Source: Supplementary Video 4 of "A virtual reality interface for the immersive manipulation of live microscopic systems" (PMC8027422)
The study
The authors link three-colour holographic microscopy, holographic optical traps and a virtual reality headset, so that a user can view and handle a live microscopic sample from inside it. They test it on microspheres and live E. coli.

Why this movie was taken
It tests direct rendering of the reconstructed volume, without fitting ideal shapes. It is the headset user's view, not a camera image; the viewpoint can move, so shifts and size changes on screen may come from the user. Pale objects are isosurface meshes of holographic reconstructions of unlabelled E. coli; their colour and shading report no marker. Which strain (RP437 wild type or HCB437 smooth swimmer) is not stated. The red line is probably the virtual pointer; dark patches on the gridded floor are probably rendered shadows. Single panel. The imaged volume is about 56 x 56 x 20 µm; no scale bar or clock, grid spacing and playback speed not stated.

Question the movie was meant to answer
What can be seen of the shape, position and any movement of individual bacteria in 3D when the sample is viewed from within?

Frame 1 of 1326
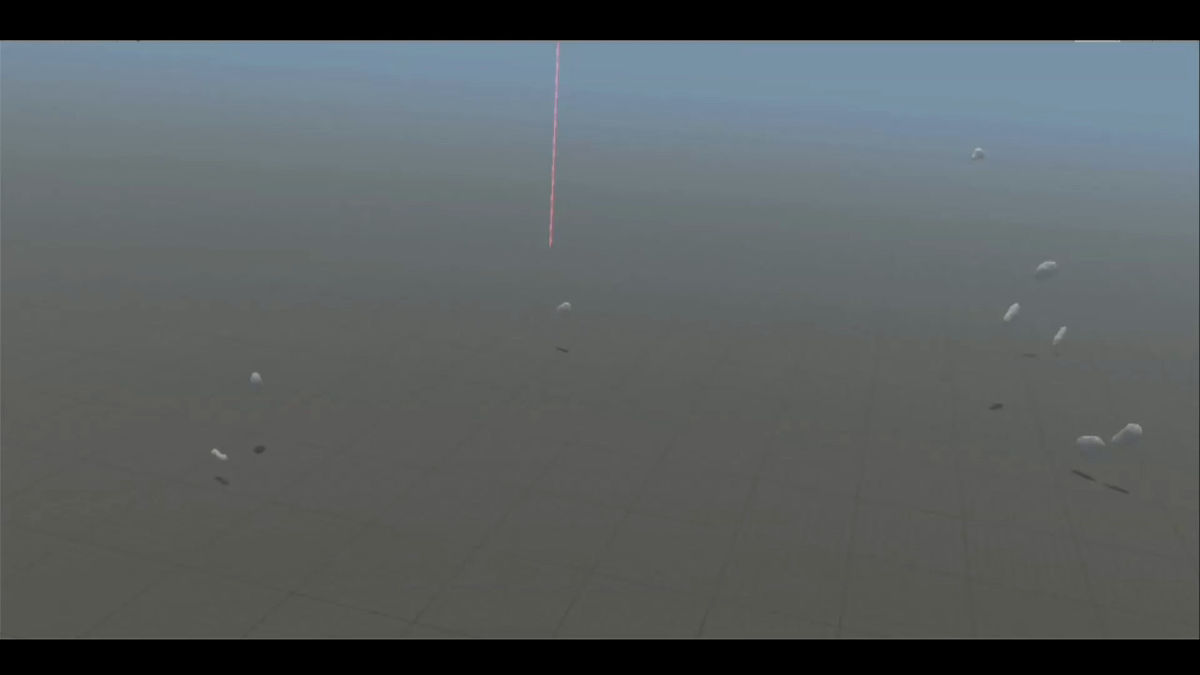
Individual E. coli cells hang in liquid at different depths, a dilute suspension in which each cell can move largely independently. About nine pale bodies are visible, and several sit clear of the dark patches beneath them; if those patches are shadows, these cells are above the rendered floor, which need not be the real chamber surface.

An E. coli cell is typically a rod about 2 µm long and under 1 µm wide. Its flagellar motors, driven by the proton gradient across the inner membrane, turn helical filaments: in wild type, a counterclockwise-turning bundle drives runs, while clockwise switching causes tumbles. A smooth swimmer rarely tumbles. Without flagellar thrust, a cell would only drift, sink slowly and jiggle by Brownian motion. The movie can test which of these occurs by following each body's position and long axis; the flagella are too thin to appear in these meshes.

Some cells now show elongated profiles pointing in different directions, while others look short and rounded, probably because they are seen nearly end-on or reconstructed coarsely. One small body near the floor looks slightly pinched, which could be a dividing cell or a mesh irregularity. Two others lie close together without clear evidence of attachment. One frame cannot show whether any cell is swimming.

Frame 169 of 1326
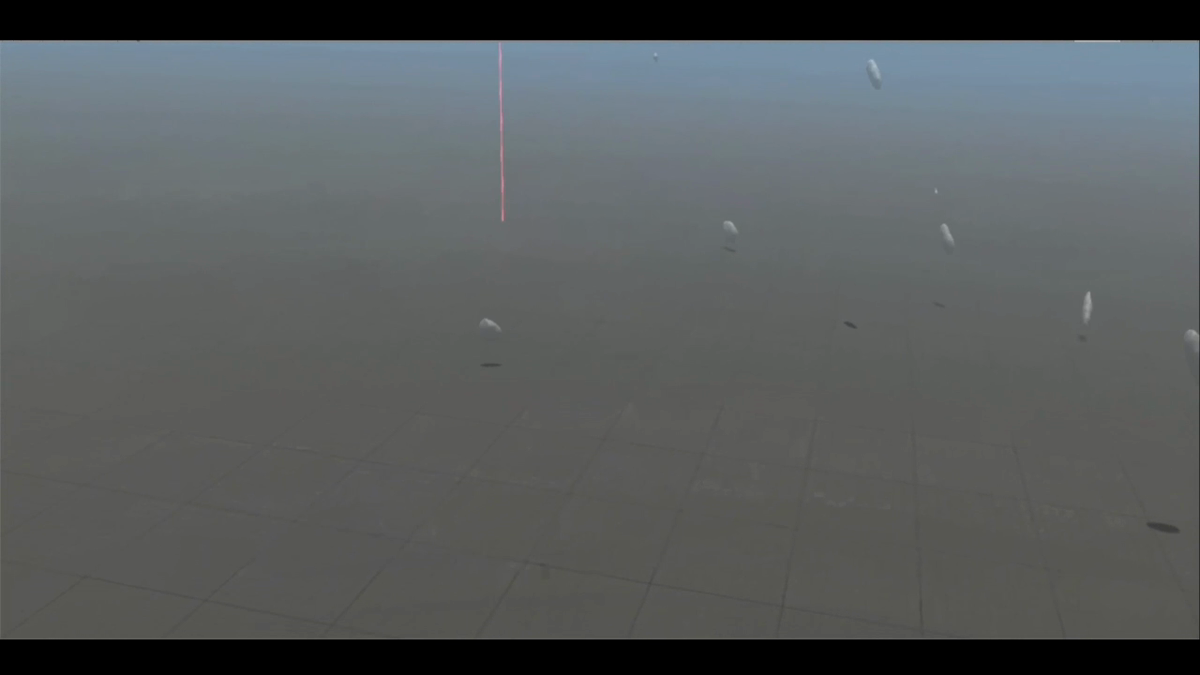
At least one E. coli is swimming independently, because a cell near the floor can be followed on a long, straight run while others hold their places. From about frame 124 to 169 this low cell and its shadow cross the view in similar-sized steps, from well inside the volume to the far frame edge, without an obvious stop or turn. Over the same frames a nearer, steep cell stays almost fixed relative to that edge. Earlier, a high cell also nearly keeps its place between the far edges for about 80 frames. Viewpoint motion or a shared flow would carry such neighbours together, so a flagellar bundle pushing the low cell is the best explanation.

In other work, E. coli swim at roughly 20–30 µm/s (PMC13078776), enough to cross this volume in a few seconds, whereas Brownian motion shifts a cell only a micrometre or two in that time. Other swimmers would explain why most of the frame 1 arrangement, including the close pair, is no longer recognisable. The unknown playback speed prevents a speed estimate.

Several cells now look steeply tilted, although holographic reconstruction can stretch bodies along the optical axis. The specks may be distant cells or incomplete meshes. The pinched body cannot be traced, so division remains unsupported.

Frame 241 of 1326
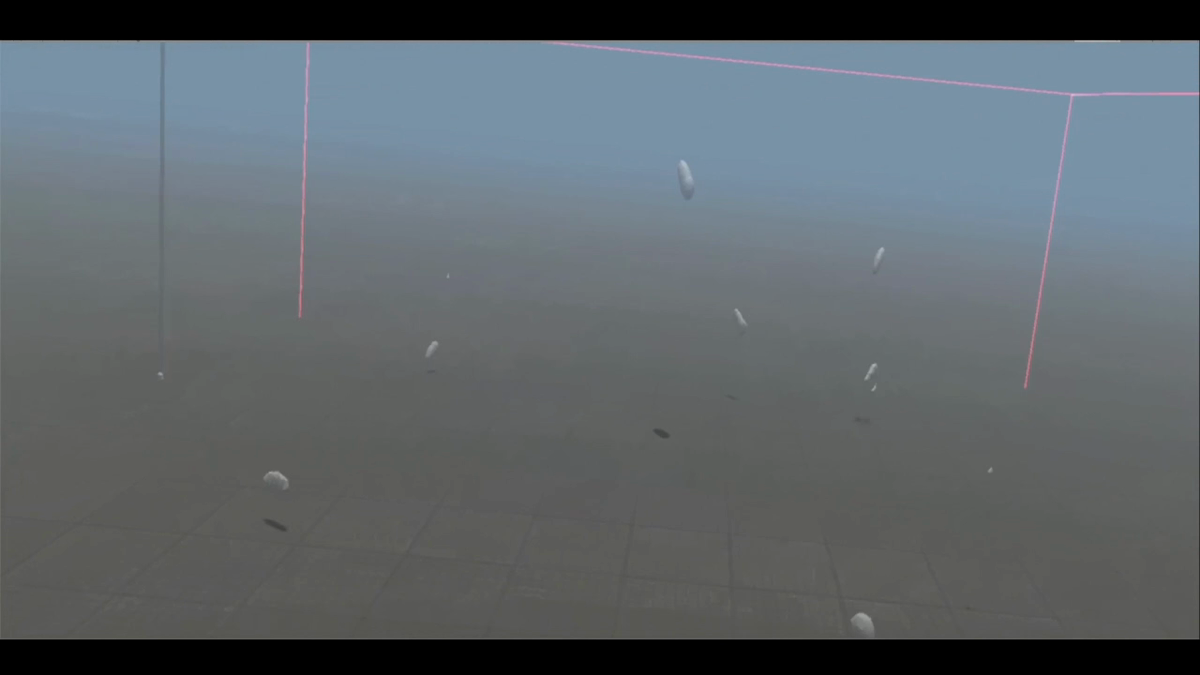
Two low E. coli swim in opposite directions while a higher cell holds its place, which is the best evidence so far for independent propulsion. Between about frames 181 and 199 one cell just above the floor moves inward from the near side of the far frame edge, while another comes the opposite way, and they meet at similar heights. The second then continues through frame 241, while the viewpoint is nearly steady, in even steps slightly shorter than its own body for every three frames. A run pushed by a flagellar bundle would look like this. Flow, or shear between depths, would not carry neighbours at similar heights in opposite directions. The first cell is not traced securely after they meet.

Meanwhile a higher cell and its shadow hardly move, but its profile lengthens from rounded to rod-like. The turn could be Brownian rotation or a reorientation by its flagella; mesh changes may exaggerate it, so I would not call it a tumble. The red lines that now meet at a corner look like edges of the imaged volume, not a pointer.

The specks come and go and some bodies look broken into lobes, which favours incomplete meshes over cell fragments or division.

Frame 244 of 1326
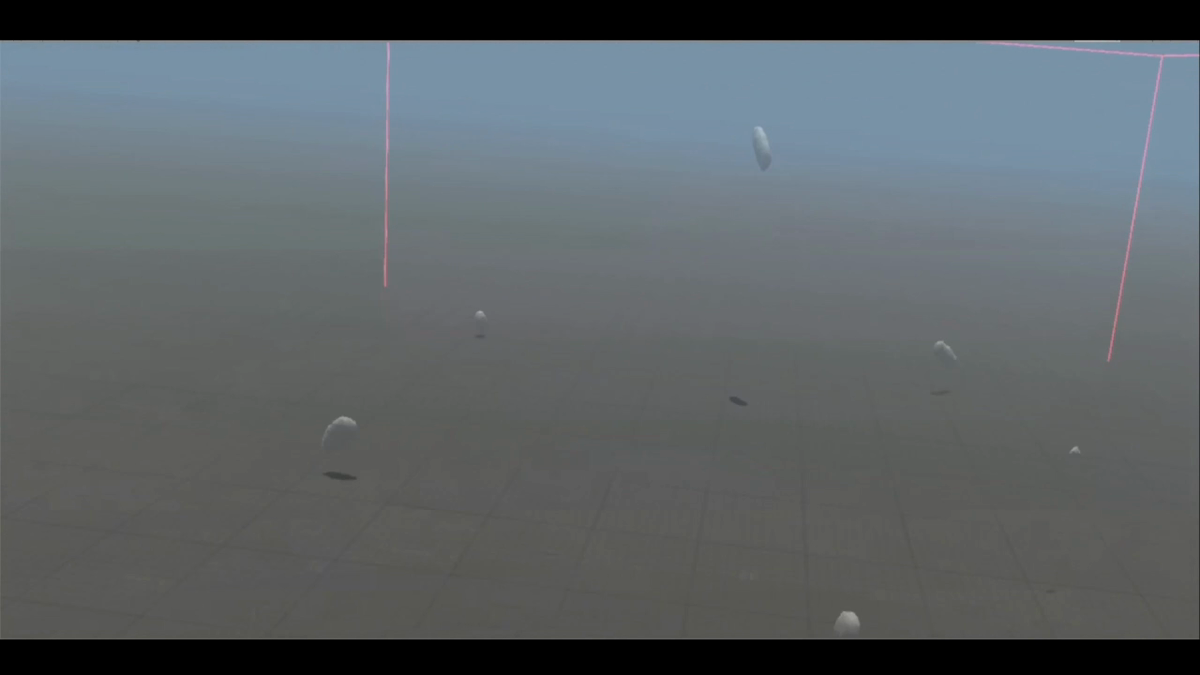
Several E. coli hold their places over this short interval, while two cells near the floor probably keep swimming. The viewpoint turns, carrying the frame edges, the highest cell and its shadow across the view together, so that cell has stayed nearly put. The nearest body instead slips the opposite way, continuing the even steps it has made since it entered view a few steps earlier. That repeated motion favours flagellar thrust over parallax. The low runner from frame 241, now beside the far frame edge, also shifts a little farther in the same direction as before.

The highest cell keeps its steep, elongated profile, so its earlier lengthening was probably not momentary mesh flicker. A cell near the far frame edge also stays roughly in place but reverses its apparent tilt; its tilt may have changed because the mesh reformed rather than because flagella or Brownian motion turned it.

Two rod-like bodies vanish within three frames, including one well inside the group. Reconstruction dropout is more likely than swimming out, so changing cell numbers alone are poor evidence of motility.

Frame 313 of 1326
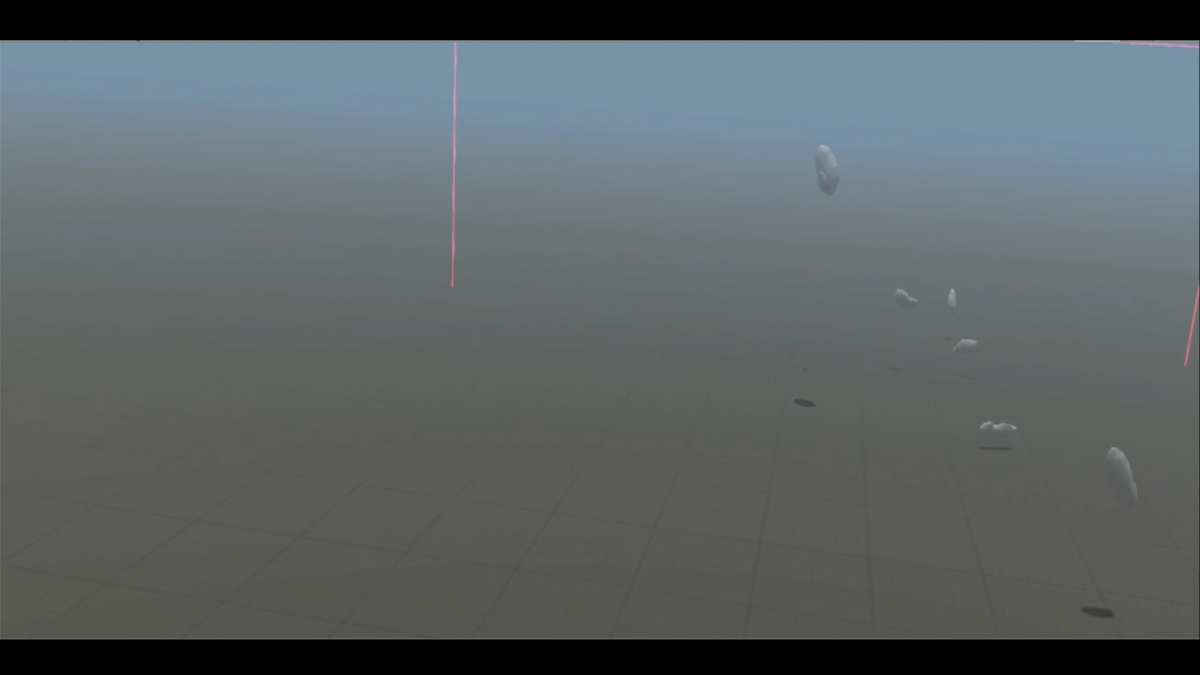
One E. coli is most likely on a sustained run, driven by a counterclockwise-turning flagellar bundle. In the second half of the interval the viewpoint is nearly steady, and a lobed cell near the floor crosses the view with its shadow in large, similar steps, without an obvious stop or sharp turn. Its body lies roughly along its path, as expected of a bundle pushing a rod. Meanwhile the highest cell and a near one keep their places, so Brownian motion cannot explain the contrast. Flow confined near the floor is an unlikely alternative. A long run fits either strain.

The highest cell stays steep and elongated. It may be non-motile or held in an optical trap, which tends to align rods with the beam, but no trap is marked.

The swimmer's lobes merge and reappear, whereas a dividing cell's constriction would persist and deepen, so they are probably mesh errors. The small, distant bodies change too abruptly to follow.

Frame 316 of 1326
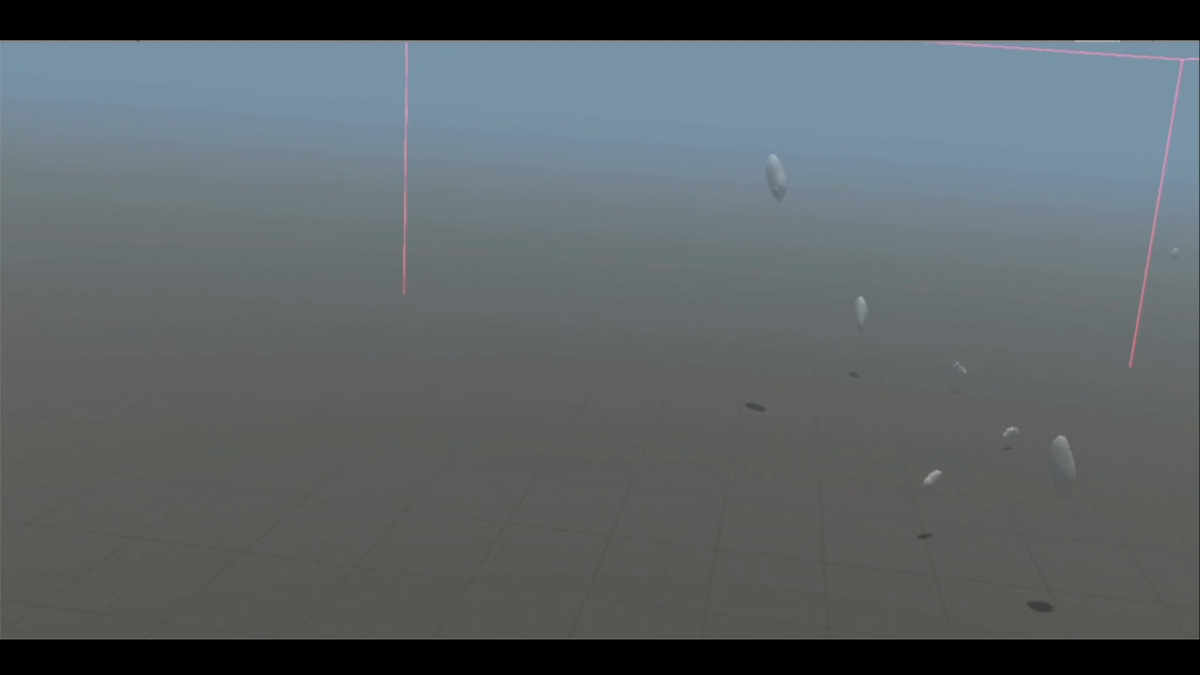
Two E. coli stay almost stationary while the lobed swimmer probably continues its run past them. As the viewpoint turns, the highest and nearest cells shift by about as much as the frame edges, keep their shadows and stay steeply tilted. That is expected if they lack effective flagellar thrust or sit in optical traps, although neither is shown.

The swimmer is now smaller and no longer shows paired lobes, but it lies where the next step of its run would place it, just beside the nearest cell. Its shrinkage is more likely a mesh change than a change in the cell, and nothing here marks a tumble or the end of the run. A second small body, well above its shadow, also appears close by. It may have been hidden by or merged with the nearest cell's mesh, and one sighting cannot show whether it swims. The small, distant bodies change too suddenly to trace, so reconstruction dropout is likely there.

The highest cell's notch has smoothed out within three frames, far too fast for a division constriction, which strengthens the view that lobes are mesh errors.

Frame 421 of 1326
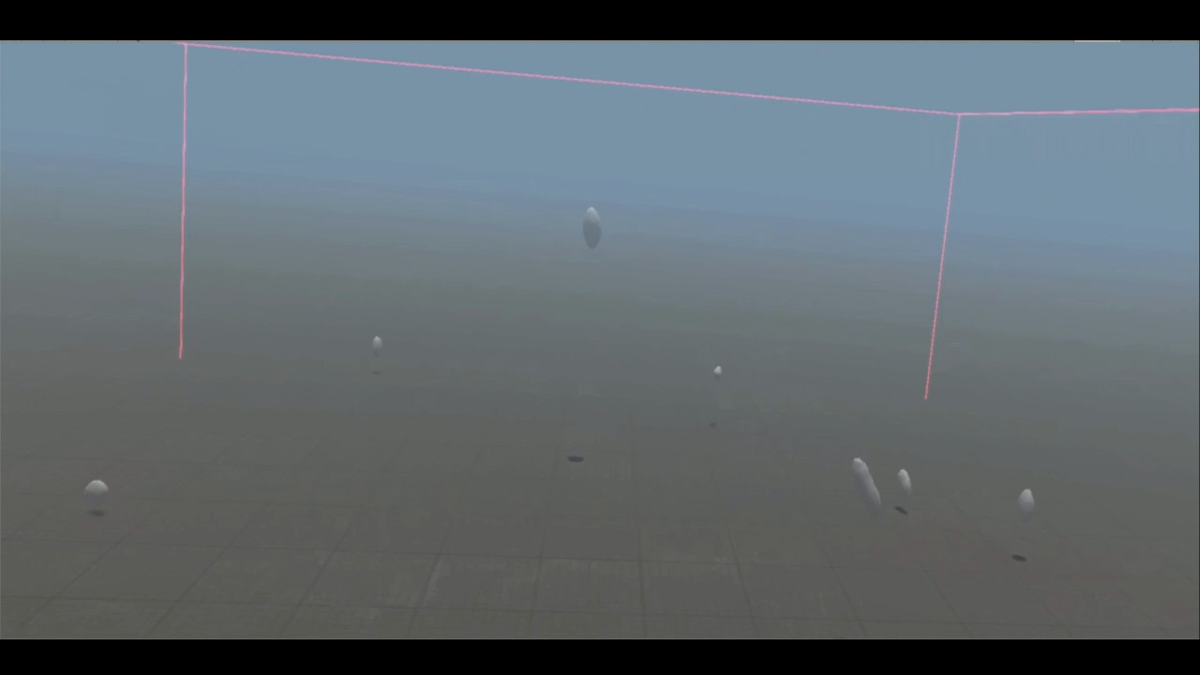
E. coli without net propulsion and swimming E. coli share the field through this interval. The highest cell, the one below it and the steep nearest cell keep roughly the same places relative to the frame edges. Past them, a small cell well above its shadow crosses to beyond the far frame edge by about frame 337. Near frames 349–364 a low cell passes in the opposite direction. Both take even steps, as runs would, and their opposite directions argue against flow.

From about frame 364 another low cell, with its shadow close beneath it, comes past the far frame edge, curves toward the viewpoint and heads back across that edge. Its gradual turn is unlike a tumble. In other work, E. coli near a solid surface swim in clockwise circles seen from above (PMC13078776). This curve has that sense, if the floor lies near a real surface and the view is not mirrored; parallax contributes.

The highest cell's lean gradually reverses, then its profile shortens: it rocks without travelling, as expected of Brownian rotation or a loose trap. This study's trapping movie draws each trap as a glowing marker, and none appears here, which favours non-motile cells. The cell below changes its profile too, though mesh errors could contribute. The small body beside the nearest cell has a separate shadow, so the two are probably not dividing daughters.

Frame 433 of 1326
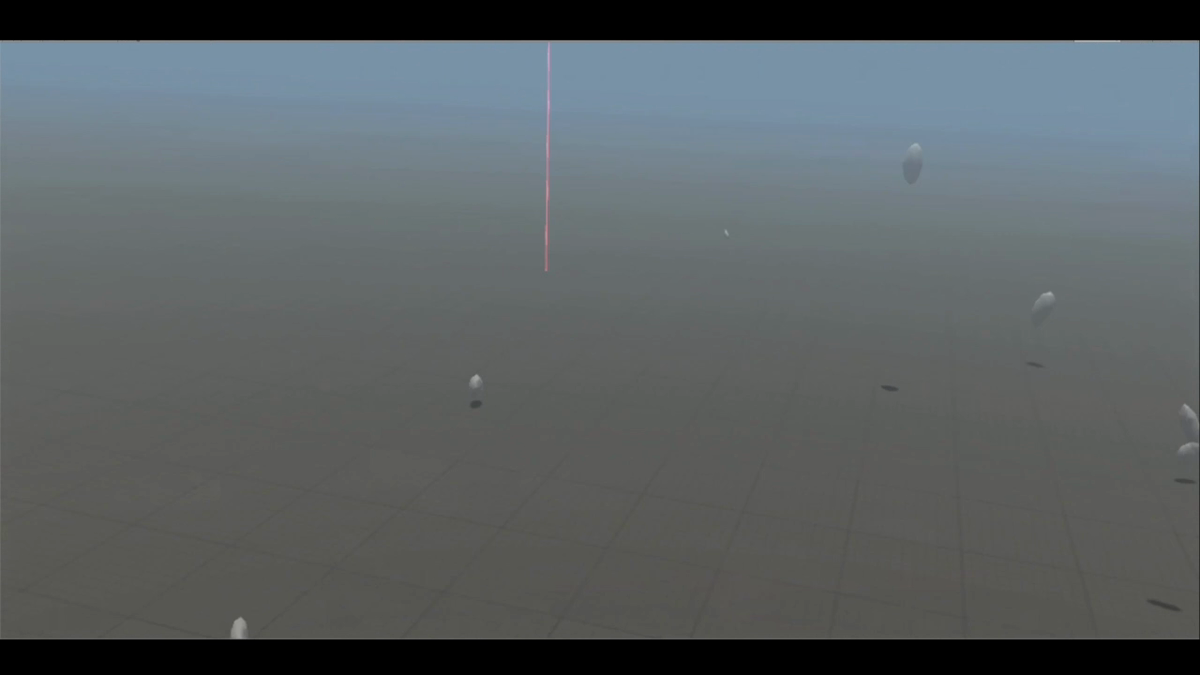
Several E. coli stay in place without net thrust, and one of them probably turns in place. As the viewpoint pans, the highest cell, the low cell near the far frame edge and the rod lower than the highest cell move across the view together. That rod grows from a speck to a full profile, most likely as its mesh fills in; it then leans progressively further over, and its shadow lengthens to match. Such a steady tilt without travel fits Brownian rotation, or flagella turning without producing a run, better than momentary mesh flicker.

The nearest cell and its small neighbour overlap, then appear one below the other. Their shadows lie well apart, which strengthens the reading that they are separate cells at different heights, not dividing daughters.

One low cell beyond this pair shifts outward more than its neighbours before leaving view. It may be swimming, but two sightings cannot establish a run.

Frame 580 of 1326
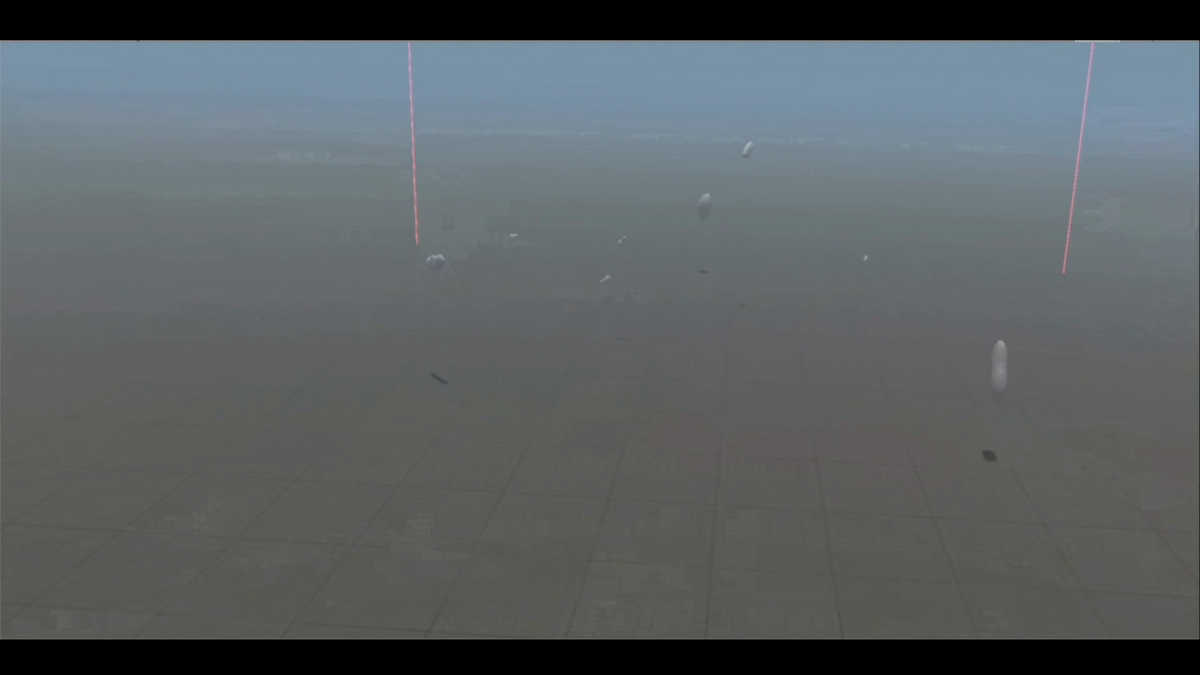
At least two E. coli are swimming while others stay put. The low cell beside the far frame edge barely travels at first; from about frame 466 it moves away from the viewpoint, then inward, back toward the viewpoint and finally out across the edge by frame 514, nearly closing a loop. A low cell repeats much of this path around frames 532–562 and may be the same one. Its shadow stays close beneath it, and the turn is smooth and clockwise seen from above. This resembles frames 364–412 and fits flagellar swimming beside a surface: body and bundle counter-rotate, and drag near the wall bends the path. Nearby stationary cells do not share the motion, so parallax cannot explain it. Around frames 478–496 another rod and its shadow recede past the group as the rod gains height, consistent with an upward run.

The highest cell stays about midway between the far frame edges; when two candidates appear there late, the upper one carries on its path. A nearer upright rod also keeps its place, as expected of a non-motile cell.

A lobed body appears high near the edge about frame 562, separate from the low cell. By frame 580 the gap to its shadow has roughly halved, so it has probably swum downward.

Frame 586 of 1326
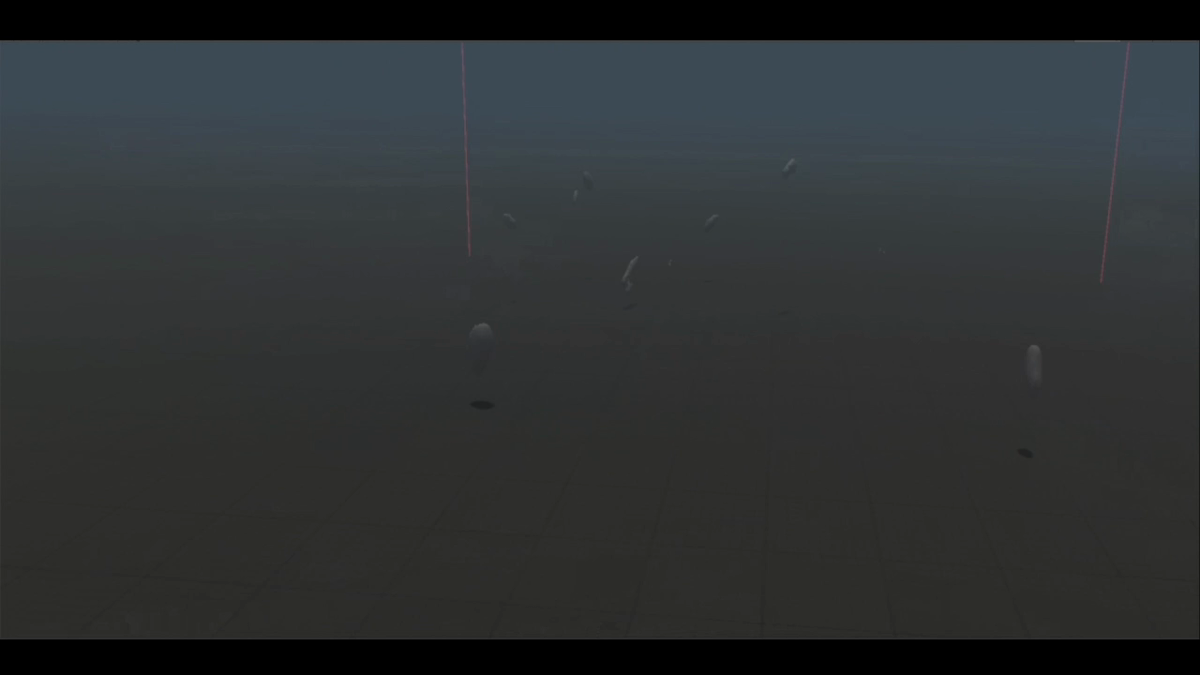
At least two E. coli still lack net propulsion, while a third is probably swimming down toward the floor. As the viewpoint turns, the highest cell keeps its tilt and its place midway between the far frame edges, and the upright rod also stays put above its shadow. Non-motile or trapped cells would both behave this way.

The lobed body by the other frame edge appears as two low pieces, then as a single rounded body, while its shadow stays nearly in place. The gap between body and shadow narrows by nearly half over these six frames, continuing the decline seen before frame 580. The upright rod's gap hardly changes, so the moving viewpoint does not explain the narrowing. E. coli sediments far too slowly to fall this far, and the steadiness of the change makes a depth error unlikely; a steep downward run is the better reading. Two pieces becoming one favours unstable reconstruction over division.

A central rod may reverse its lean without travelling, but its narrowing could be mesh change. The whole scene darkens, so fading small bodies need not be cells leaving.

